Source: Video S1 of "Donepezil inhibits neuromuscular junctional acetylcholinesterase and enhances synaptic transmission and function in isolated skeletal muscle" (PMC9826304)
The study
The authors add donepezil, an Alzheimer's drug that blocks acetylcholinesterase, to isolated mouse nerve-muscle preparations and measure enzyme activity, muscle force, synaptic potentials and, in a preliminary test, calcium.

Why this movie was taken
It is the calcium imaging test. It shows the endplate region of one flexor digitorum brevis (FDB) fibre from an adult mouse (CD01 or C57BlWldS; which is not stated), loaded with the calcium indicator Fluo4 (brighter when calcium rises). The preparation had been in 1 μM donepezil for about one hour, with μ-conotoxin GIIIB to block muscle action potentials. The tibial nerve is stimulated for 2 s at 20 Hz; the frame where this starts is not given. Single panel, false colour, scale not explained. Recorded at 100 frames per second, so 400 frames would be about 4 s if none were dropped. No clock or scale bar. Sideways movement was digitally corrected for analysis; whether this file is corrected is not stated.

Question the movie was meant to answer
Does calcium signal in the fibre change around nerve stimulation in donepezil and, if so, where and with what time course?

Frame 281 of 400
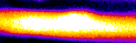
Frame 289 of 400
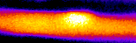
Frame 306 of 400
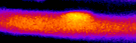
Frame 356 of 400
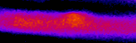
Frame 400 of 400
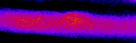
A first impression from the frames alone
One compact calcium focus outlasts the fibre-wide signal after release stops. Frames: when fibre signal falls after about frame 272, both ends leave saturation first. A focus about one fibre width long stays at the display maximum to about frame 297, is strongest just beneath the bulging membrane, and is only slightly above the axis by frame 400. No such focus is obvious at rest. Knowledge: inhibiting acetylcholinesterase prolongs acetylcholine action at the endplate, and similar outlasting endplate signals were reported with omethoate plus μ-conotoxin in mouse FDB [PMC9361872]. Inference: this may be a donepezil-dependent local calcium excess, with pathological relevance if it recurs. Thickness, a higher hidden peak or slow local clearance could also produce it.

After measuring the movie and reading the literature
Calcium signal lingers at the nerve-muscle contact
In the one donepezil-treated mouse muscle fibre filmed, the calcium signal stays high in a small patch at the nerve contact for several tenths of a second after it has fallen elsewhere; this is real, and it is the result the paper itself reports and plots.

What cannot be settled comes first: this is one fibre and one train, with no before-drug movie, no receptor label and no blocker. Dependence on donepezil and the route of calcium entry are therefore not tested by the movie.

What is seen is clear. The whole visible length lights up at frame 70 and starts to fade near frame 272, as expected for a 2 s train. The fibre to either side leaves the display ceiling at frames 282-284 and the patch on the bulging flank at about 294, slightly before the reader's 297. At frame 306 the patch is 1.38 and 1.55 times the left and right regions, against 1.06 and 1.07 at rest. It is about one fibre diameter long and hardly moves or widens.

Shape was the main worry. On the way up, at the same fibre brightness, the patch was no brighter than its surroundings (134 against 142 and 135); on the way down it was (194 and 205). The bulge forms later, so I also divided by the late, bulged image: the patch still stood out (1.79 against 1.38-1.46), with or without registration, and was the only such place in a scan along the flank.

Some measurements go the other way. An excess of 12 levels by one baseline and 22% by another remains at the end, and shape may explain part of it. The excess time constant is 0.4-0.7 s depending on the method. Final decay rates in the patch and elsewhere are similar, so the difference is a higher level and a delayed early fall. Clipping hides the peak.

The likely cause is transmitter persisting when cholinesterase is blocked: the paper states that control junctions gave no signal and shows dose-dependent aftercontractions. But single endplate potentials in 1 uM donepezil last only about 27 ms, so summation, slow clearance or store release must also contribute. Pathological meaning is untested.

None of the core finding is new. The video caption describes it, Figure S2 marks this patch as the endplate and plots its delayed fall, and the Discussion gives the explanation. The nearest other paper, by the same group with omethoate, shows a similar endplate signal in the same muscle with the same dye and toxin. I score it low: real, reasonably interpreted and already reported.

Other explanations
1. Contraction bulge or thickness as the main cause: about 10%. Against: the onset control and the late-shape control. For a minor part: 12-22% excess persists at the end, and the bulge itself could have been larger at frame 300 than at 391-400.
2. Higher hidden peak under clipping, with normal local decay: about 25% as contributor. For: 41% of the image is clipped, and late single-exponential rates are similar (focus 0.37 s; others 0.32-0.41 s). It would still be a local calcium excess.
3. Slow local clearance or store release rather than continued entry: about 30% as contributor; not tested.
4. Overlying nerve terminal, Schwann cell or focus shift: about 5%. Size of about one fibre width and little movement argue against it; focus in z cannot be measured.
5. File or colour artefact: under 2%.

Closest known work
PMC9826304 (source, opened): same fibre, same observation, same interpretation. Nothing of the core finding is left as new; only my onset and late-shape controls are additional.
PMC9361872 (opened): same group, mouse FDB, Fluo-4, mu-conotoxin, omethoate instead of donepezil; endplate fluorescence outlasts the train, sometimes rising after it, and is reduced by 5 mM magnesium. Differs in drug; here the focus only declines once unclipped.
Other hits were not opened; their titles and openings show no closer case.

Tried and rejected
Duplicate frames and colour-scale artefact: none found. Bright spot at rest: none; the fit gives -7 levels. Resting thickness: rejected by the onset control. Late bulge shape as the whole cause: rejected by dividing by the late image. Misregistration: no effect on the focus. Axial spreading: none seen. Peak during the train: not measurable because of clipping. A distinctly slower final decay rate at the focus: not supported by fits from frame 301. My earlier single tau of 0.7 s: method-dependent, now 0.4-0.7 s.

